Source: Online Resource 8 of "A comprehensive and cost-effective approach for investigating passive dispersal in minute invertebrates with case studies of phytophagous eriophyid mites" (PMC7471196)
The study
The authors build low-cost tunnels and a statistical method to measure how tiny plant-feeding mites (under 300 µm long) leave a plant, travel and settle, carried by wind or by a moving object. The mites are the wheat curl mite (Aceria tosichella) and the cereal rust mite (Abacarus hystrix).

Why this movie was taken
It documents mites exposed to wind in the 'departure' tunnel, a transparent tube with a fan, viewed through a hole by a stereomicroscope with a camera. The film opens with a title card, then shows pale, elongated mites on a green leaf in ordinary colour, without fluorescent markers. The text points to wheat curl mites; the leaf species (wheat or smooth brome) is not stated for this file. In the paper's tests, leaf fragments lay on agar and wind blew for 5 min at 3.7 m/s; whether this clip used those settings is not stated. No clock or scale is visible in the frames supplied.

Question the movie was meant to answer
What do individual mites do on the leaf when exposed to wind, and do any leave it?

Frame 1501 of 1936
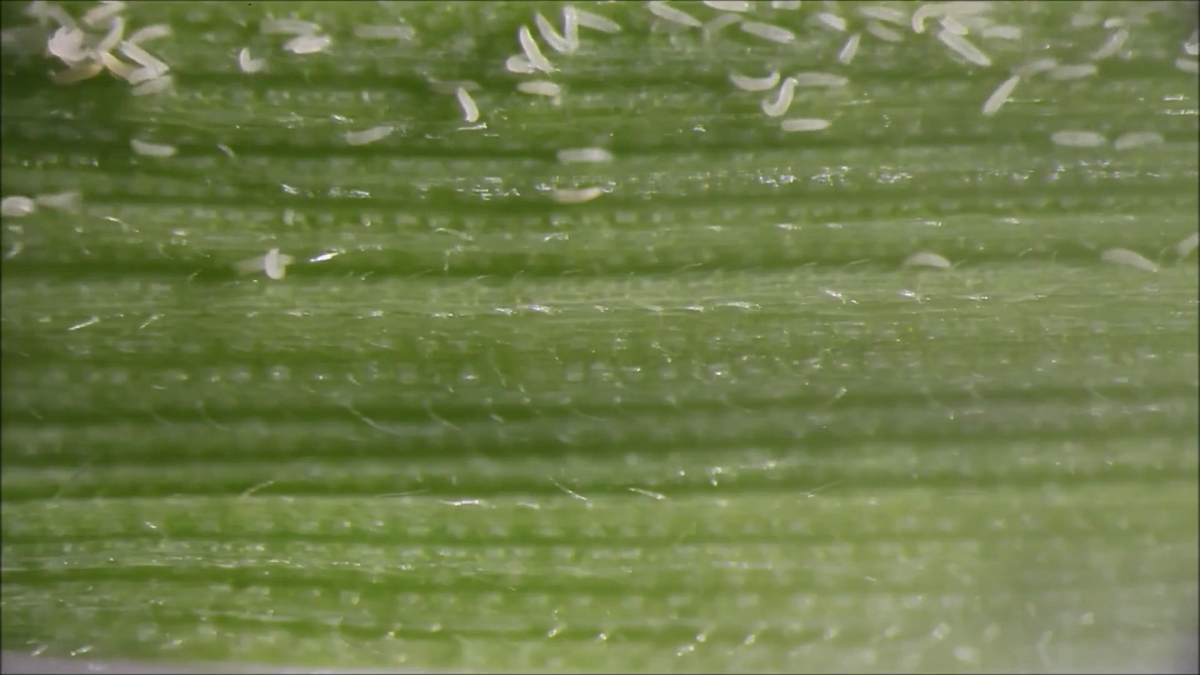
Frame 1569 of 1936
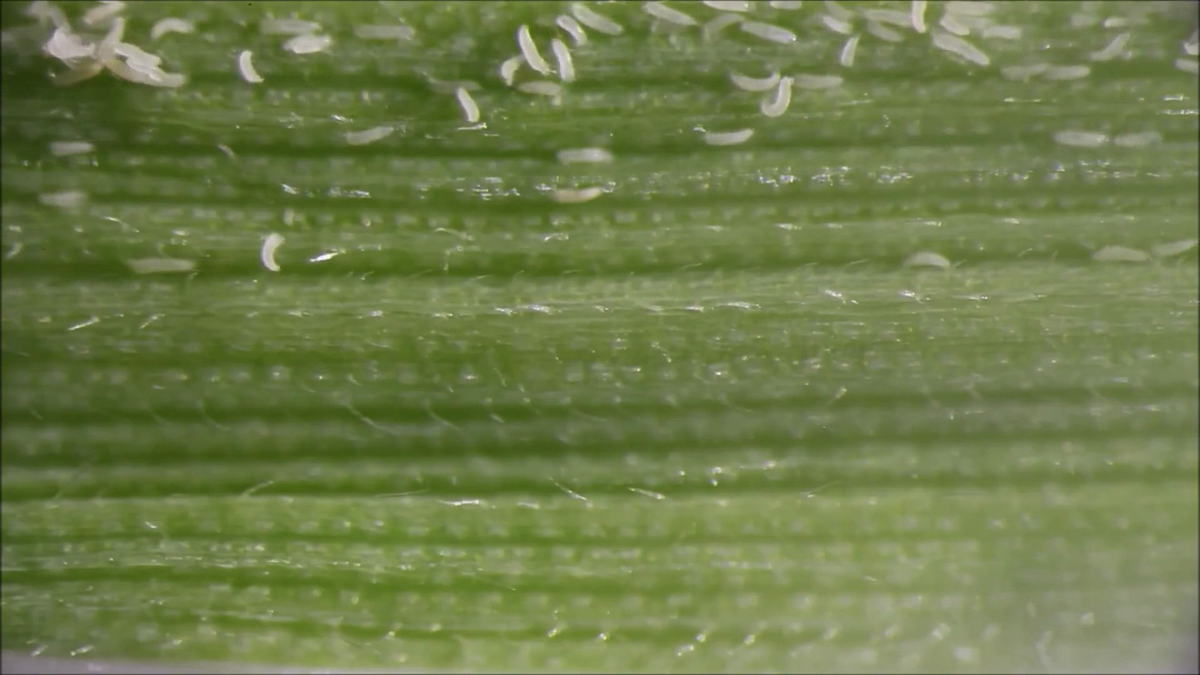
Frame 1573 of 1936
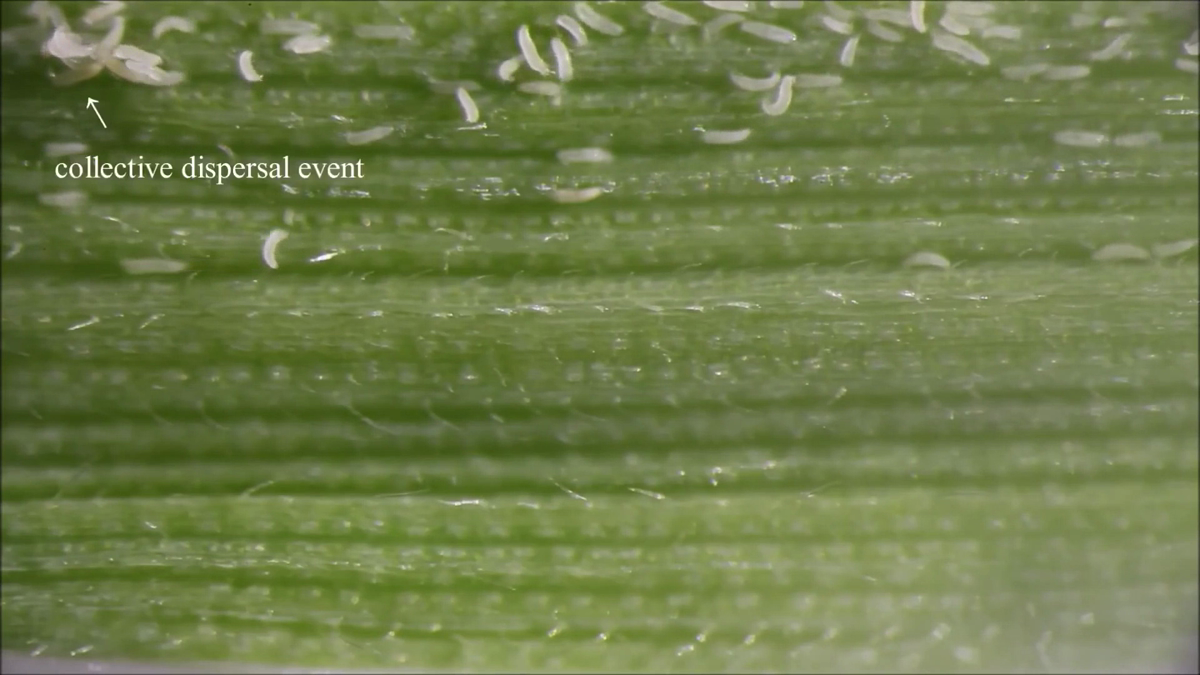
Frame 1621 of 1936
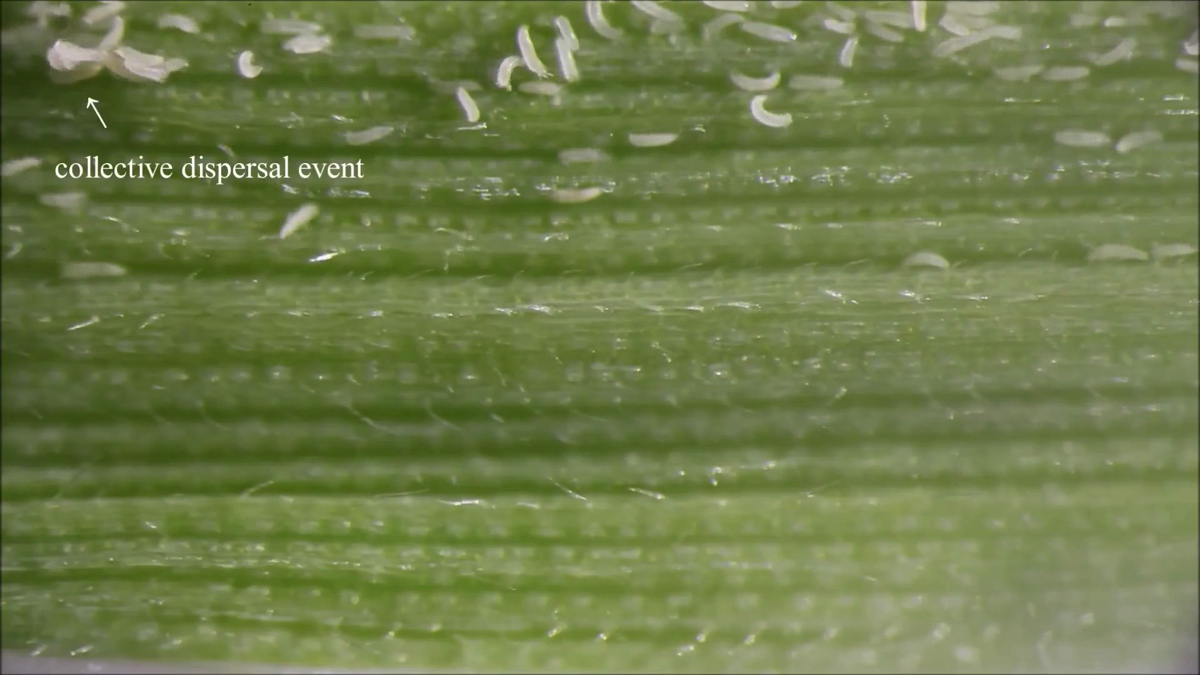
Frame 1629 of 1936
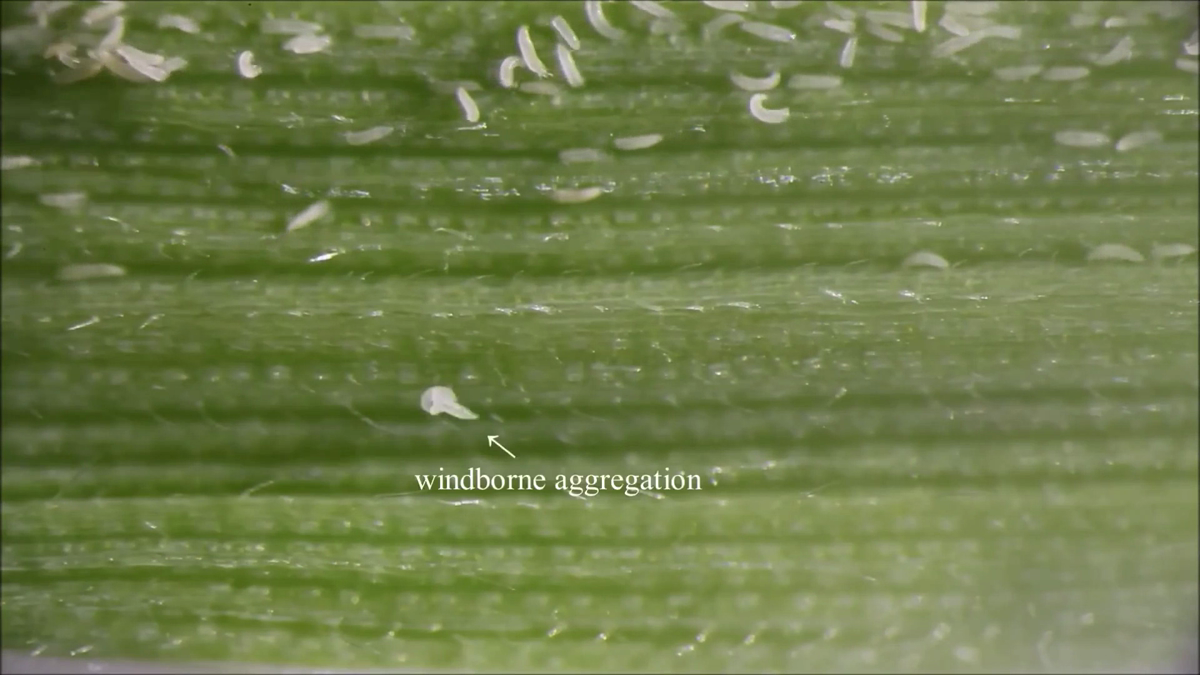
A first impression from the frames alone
The clump splits: a tight knot is torn off as one unit while splayed members and the bodies beneath hold on. Seen: the knot tightens on one side of the clump (1621). By 1629 several mites sit together about eight body lengths away, while nearby walkers hardly move and the rest of the clump stays. Inference: mites in the knot gripped each other more firmly than the leaf, so drag on the whole bundle fell on a few footholds. This would make the dispersing unit a mechanically defined part of the clump, not the whole aggregation. The frames do not show that the mites gathered in order to leave.

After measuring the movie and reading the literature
Part of a mite clump blows off together
In one event filmed in a tunnel built to blow wind over leaf mites, a bundle of about three or four mites left one side of a clump, moved about nine body lengths in two jumps while still joined, and then untangled and moved, while the other side of the clump stayed on the leaf.

What cannot be settled comes first. This is one event in one movie (1 of 1); the paper's three other movies are device drawings. There is no side view, wind direction, scale, force or no-wind control, so the proposed cause cannot be tested here. One count goes against it: of two equally compact lobes, one left and one stayed.

Wheat curl mites cannot fly and spread mainly on wind. They are known to stand up and to join into chains held by legs or tail suckers, and chains are reported to be blown off more often. This movie shows such a departure, labelled by its authors 'collective dispersal event' and then 'windborne aggregation'.

The observation holds. At frame 1621 a lobe of white mites lies at the left of a clump. At 1625 it is gone and one block of about the same area lies beside the clump; at 1629 one bundle of that area lies about nine body lengths from the start, across the leaf ridges (1254, 1368 and 1361 pixels). The camera did not shift and no cut falls there. No neighbour jumped, though neighbour movement was toward the high end of its usual range; the same kind of test detects the single mite blown off earlier. The bundle then uncoils into three, perhaps four, moving mites.

Three details need correcting. The part that stayed was not splayed: it was a compact fan of about three mites, which later came apart and mostly moved off on the leaf. The left knot was not newly tightened; a compact ball had been there for much of the clip. And the two lobes were separate groups until roughly frames 1529-1569, so 'the clump splits' may overstate how unified it was.

On cause, a bundle that leaves whole was, at that moment, held together better than it was held down; that nearly restates the event. By eye, tan bodies lie where the lobe had been and remain, but a pixel test did not confirm that they are still. The right lobe lay on a similar body and stayed. Exposure, footing and active letting go remain as plausible as grip.

The paper's text, as read, does not discuss the partial loss, but the event is its own labelled example. The nearest paper opened already reports small joined groups arriving together in this species. What is left as new is a detail seen once: part of a clump went, and the rest and the bodies beneath stayed. Laska et al. 2019, the likeliest place for it, could not be opened. High-speed side views of many clumps, with the tan bodies identified, would decide it.

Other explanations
1. Active or timed release: mites at the base let go while still linked. FOR: the lobe reshaped and stretched for about 90 frames before leaving, and chain forming is known in this species. AGAINST: nothing visible specific to letting go. About 0.3.
2. Exposure or footing, not grip, chose the part. FOR: 1 of 2 equally compact lobes left; a compact ball earlier stayed for a long time. AGAINST: no side view, no wind direction. About 0.5; compatible with the best explanation.
3. Two clumps side by side, so nothing 'split'. FOR: at 405-1365 the left ball and right mites are separate groups, meeting at the hub only from about 1529-1569. AGAINST: at 1593-1621 the left lobe reaches the hub. About 0.4; it weakens the word 'splits'.
4. Several mites blown separately and regrouping. AGAINST: one block at the intermediate place and the same area on landing. Below 0.03.
5. Splice, jump cut or drift. AGAINST: a check. Below 0.03.
6. Walking. AGAINST: about 445 px in at most 4 frames while neighbours change within their usual range. Below 0.01.
Separate open point: the bundle came to rest on a leaf hair already visible at 1621; snagging is possible, untested.

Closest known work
Nearest opened: PMC8752673 (passages). Same species; defines chains as two or more mites attached by caudal suckers or legs and says dispersed mites were found in small joined groups (mean 1.58-1.80 per infested plant). Same: small linked groups travel together. Differs: in the passages read, no view of the break-off or of which part leaves. What is left as new is only that detail, seen once.
Laska et al. 2019 (not opened; not found in search; known through): chain formers are more often blown off. Whether partial break-off is described there was not checked, and it is the likeliest place.
PMC5478656 (opened, passages): standing and chain forming under wind; no break-off in passages read.
PMC3077419 (opened, passages) and PMC3797074 (opened, passages): spider-mite silk balls, live outer layer over a mostly dead core, loosely attached and said to be removable by wind. Differs: silk, thousands of mites, no wind tested.
PMC12419876 (abstract only): dandelion seeds detach according to wind direction; an analogy.

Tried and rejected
Wind direction from other departures: the only other labelled one is at the left edge and no landing was found. Stillness of tan bodies by pixel change: not confirmed; windows changed by 2.8-17 (left tan), 9.8-18 (hub) and 7.9-36 (right tan), with white mites crossing them, and the bare-leaf control window (17-21) contained text, so it was no control. First area measurement failed for memory and was redone. A thin line near the landed mites looked like a tether but is a leaf hair already there at 1621. Counting mites inside the knot before departure was not possible by eye. Searches on break-off of mite clumps found none; weak evidence, as only open titles and abstracts are searched.

